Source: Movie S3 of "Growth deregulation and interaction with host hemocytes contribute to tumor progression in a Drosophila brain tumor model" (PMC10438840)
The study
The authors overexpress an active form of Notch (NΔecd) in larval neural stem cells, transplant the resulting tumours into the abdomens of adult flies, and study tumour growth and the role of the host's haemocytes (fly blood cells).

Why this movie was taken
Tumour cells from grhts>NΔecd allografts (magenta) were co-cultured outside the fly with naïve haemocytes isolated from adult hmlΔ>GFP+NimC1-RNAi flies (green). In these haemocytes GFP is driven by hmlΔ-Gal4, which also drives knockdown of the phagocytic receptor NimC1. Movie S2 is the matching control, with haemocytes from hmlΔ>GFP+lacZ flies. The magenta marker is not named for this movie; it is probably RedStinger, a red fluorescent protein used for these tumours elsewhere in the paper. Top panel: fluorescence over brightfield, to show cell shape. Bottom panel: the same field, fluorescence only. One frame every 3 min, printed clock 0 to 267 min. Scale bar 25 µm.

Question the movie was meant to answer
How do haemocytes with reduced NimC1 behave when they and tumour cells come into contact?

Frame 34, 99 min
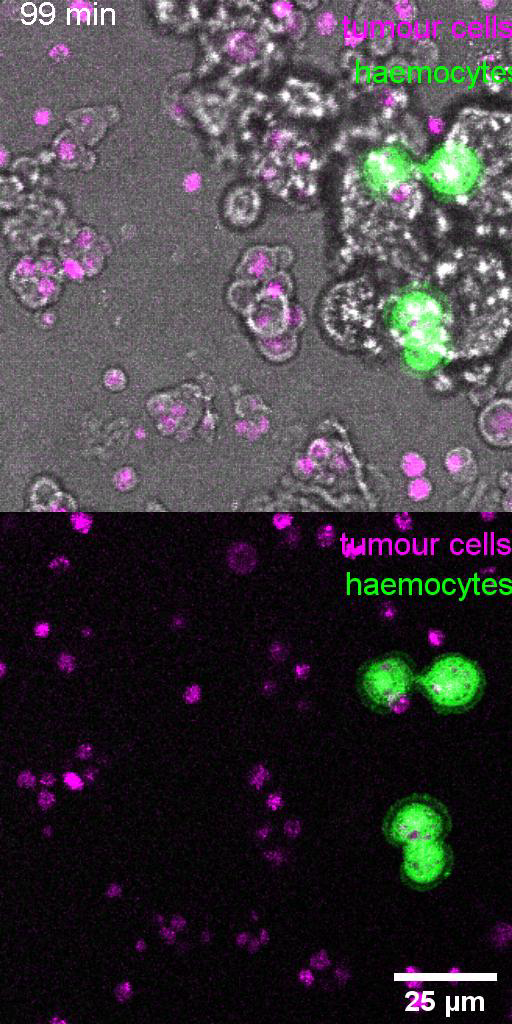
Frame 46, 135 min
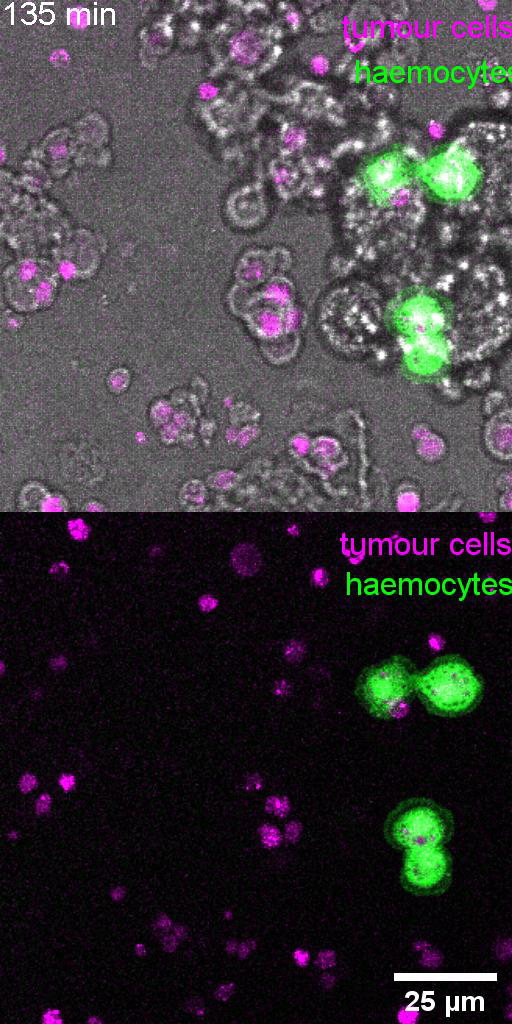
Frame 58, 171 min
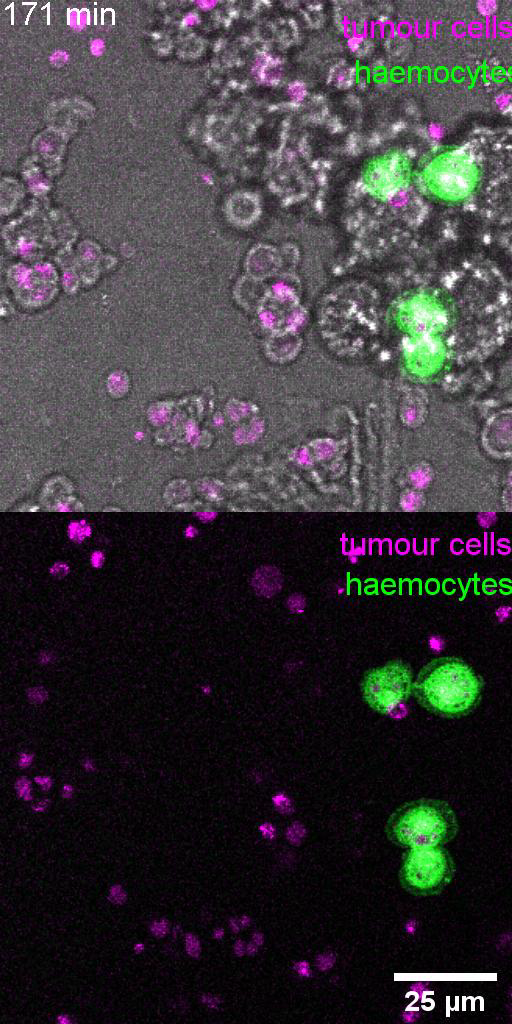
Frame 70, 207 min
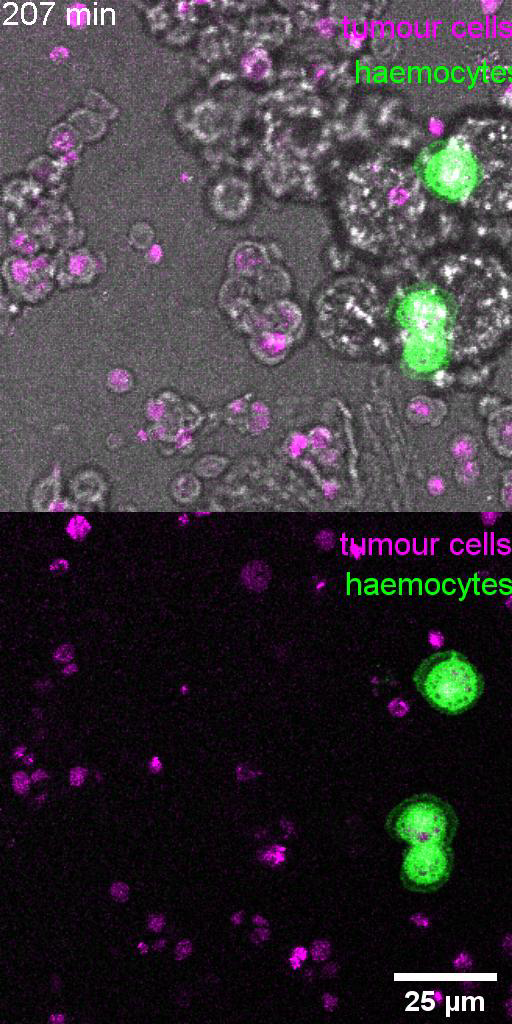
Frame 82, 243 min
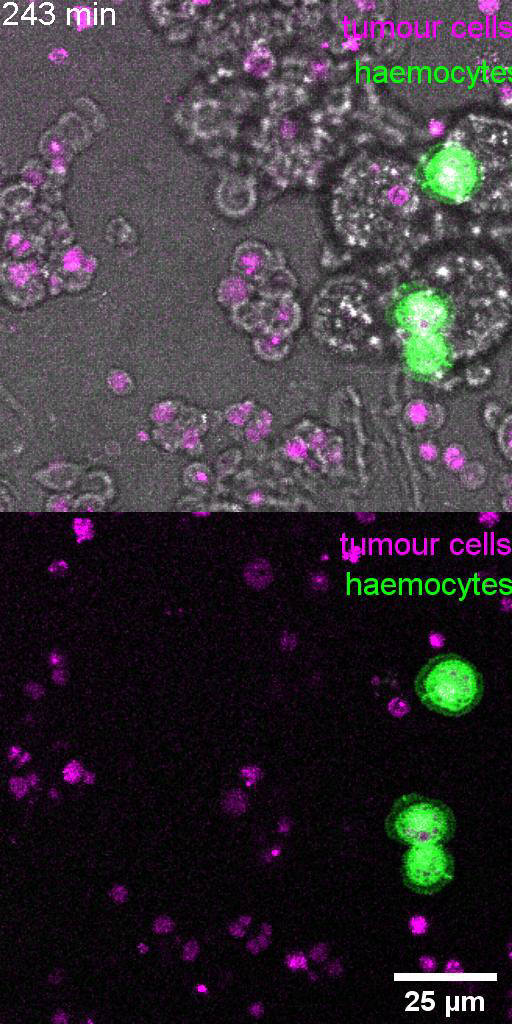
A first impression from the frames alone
One haemocyte dies in stages: fringe collapse, rounding, separation from its partner, then abrupt GFP loss. Seen: its GFP fringe is broad at 159 min and collapses from 162 min. The cell partly respreads, then shrinks and dims from 186 min. The link to its partner is gone by about 195 min. GFP is about half as strong at 204 min and lost by 207 min, while both other haemocytes stay bright. Known: loss of soluble GFP within minutes indicates membrane rupture rather than slow silencing or bleaching. Inference: the 162 min collapse may be an early commitment step about 40 min before lysis. The cell that died is the one with the longest tumour-material contact, but one cell cannot separate tumour toxicity, NimC1 loss, phototoxicity, culture stress and chance. The 162 min GFP dip partly recovers, so rounding or focus explains that step better than a leak.

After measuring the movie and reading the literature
One fly blood cell abruptly loses its contents
In a dish with tumour cells, one of four fly blood cells pulled in its thin edge, spread it again, pulled it in once more and then lost all its green protein within about six minutes, most likely because it burst, although no dye or depth scan was used to prove that.

The decisive tests for cell death, a dye, a caspase reporter and a z-stack, are absent from this movie, and the best substitute I could run is inconclusive. With that stated, the observation itself stands, for one of four bright haemocytes.

That haemocyte sits on a large, probably fat-body, cell and holds a tumour body from the first frame. Between 201 and 207 min its in-plane GFP falls from 243 to 131 to 8 units and never returns. Neither the haemocyte beside it nor the pair below (measured together) loses more than about 3% in a frame. Field jumps occur at that time, but also throughout the movie, and the other cells share them without dimming.

The staging needs correction. The fringe collapsed at 162 min, from 48 to 28 against a baseline of 53 (SD 4), and none of the three other cells did this. It then returned to 55 at 183 min, collapsed again at 186 min and stayed low; by area the recovery was only partial. The partner link was gone at 195 min. A step that reverses is poor evidence of commitment 40 min before lysis.

Did the cell burst or leave? The tumour body stayed, and magenta puncta inside the former footprint kept still for an hour. If these were the cell's own vesicles, it lysed in place. Matching the whole pattern supports this: none of 42 rotated or mirrored controls matched as well. But distances from individual puncta to vesicles were not significant (p 0.07-0.64 depending on frame and method; 0.38 in a first version), and the puncta could not be detected before the loss. I therefore put lysis or permeabilisation in place at about 85%, not near certainty.

The cause is untested. The adjacent haemocyte took up a tumour body, as the paper marks, and kept its GFP to the end; three of four cells of the same genotype stayed spread. Neither tumour contact nor NimC1 loss is specifically supported, though NimC1-null cells do spread poorly ex vivo. The control movie has no abrupt loss, yet two of its haemocytes fade by 94-98% over hours, one carrying a tumour body, so it is no clean comparison.

The paper does not report the event. Figure 7A uses this field but stops at 96 min; text, Methods, Fig. 5 and Figs S5-S7 describe no haemocyte death. The pattern resembles the precipitous GFP loss known in dying mouse macrophages. What is new is one unreported fly example, useful mainly as a caution when haemocytes are counted by GFP.

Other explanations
1. Cell left the plane or floated off intact, uncovering puncta that belong to the cell beneath: about 10% (raised from 3%). For: single plane; stage jump at frame 70; puncta not seen before loss. Nearest-hole test: 5.0, 3.2 and 2.2 px from vesicle holes in frames 66-68, p 0.07-0.09, and 0.14-0.17 allowing a common shift; against frame 69 alone 5.4, 1.4 and 11.4 px, p 0.08-0.30, and 0.25-0.64 with shift. A first version with a tighter mask gave p 0.38. Against: whole-pattern registration of holes to puncta, r 0.65, beat 0 of 42 rotated or mirrored patterns (max 0.56); half-loss at 204 min while still in outline; tumour body stayed; no neighbour dimmed.

2. GFP quenching by acidification without rupture: about 4%. GFP is pH sensitive (established knowledge). Against: no recovery in 60 min.

3. Bleaching, silencing or scaling: about 1%. Against: minute-scale loss in one cell only.

Cause, if it died (judgement, none tested):
- Culture, bleeding or light stress, or chance: about 60%. Against: 3 of 4 cells tolerate the same exposure.
- NimC1 loss and weak adhesion: about 12%. For: NimC1-null haemocytes spread less ex vivo. Against: 3 of 4 cells of the same genotype keep stable fringes; knockdown is mosaic in Fig. S7B.
- Tumour contact or load: about 18%. For: a tumour body was attached from frame 1. Also for: one of the two fading S2 haemocytes carried a magenta body, which contradicts my draft line that no engulfing cell in S2 declined. Against: the right S3 cell took up a body early, marked as engulfment in Fig. 7A, and kept its GFP; the S2 chain cell that engulfed also kept most of its GFP.
- The large cell beneath, or other: about 10%.

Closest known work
Nearest opened: PMC5682879 (passages). Single mouse macrophages in pyroptosis: movement stops at membrane permeabilisation and soluble GFP is lost precipitously 4-5 min after dye entry, not by bleaching. Same: edge activity changes, then abrupt GFP loss. Differs: mouse, known trigger, dye and swelling shown; here shrinkage, a reversible retraction first, and no dye.

PMC6852320 (passages): NimC1-null larval haemocytes spread to 120 vs 237 square microns with reduced lamellipodia ex vivo. Bears on the fringe; no death in passages read.

PMC3460944 (passages): forced Ninjurin A kills hml-positive blood cells non-apoptotically with loss of GFP; no time course.

PMC10438840 (source, opened): event not mentioned.

Abstract only: PMC11664169, PMC7349765, PMC8699444, PMC4099067.

Left as new: one unreported time course of GFP loss in a Drosophila haemocyte holding a tumour cell, with one reversible fringe collapse before it. My searches found no such time course, within the open part of the literature.

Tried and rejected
Stage jitter as the cause of the 162 and 207 min steps: jitter occurs at both times but is frequent and shared by cells that do not dim.

Bleaching or display scaling: rejected.

Looked for a GFP plume: none. Looked for a brightfield ghost: hidden by the granular cell.

Puncta as proof of in-place lysis: downgraded. Pattern registration favours it (0 of 42 nulls), point-distance tests do not reach significance, and pre-loss magenta is not above null.

Tumour contents as unique to the dying cell: not so. Magenta residuals are also seen in the right cell (68-213) and the upper of the pair (66-109), though green bleed limits this.

Withdrawn from draft: 'float-away excluded' and 'no death or decline in S2 engulfing cells'.

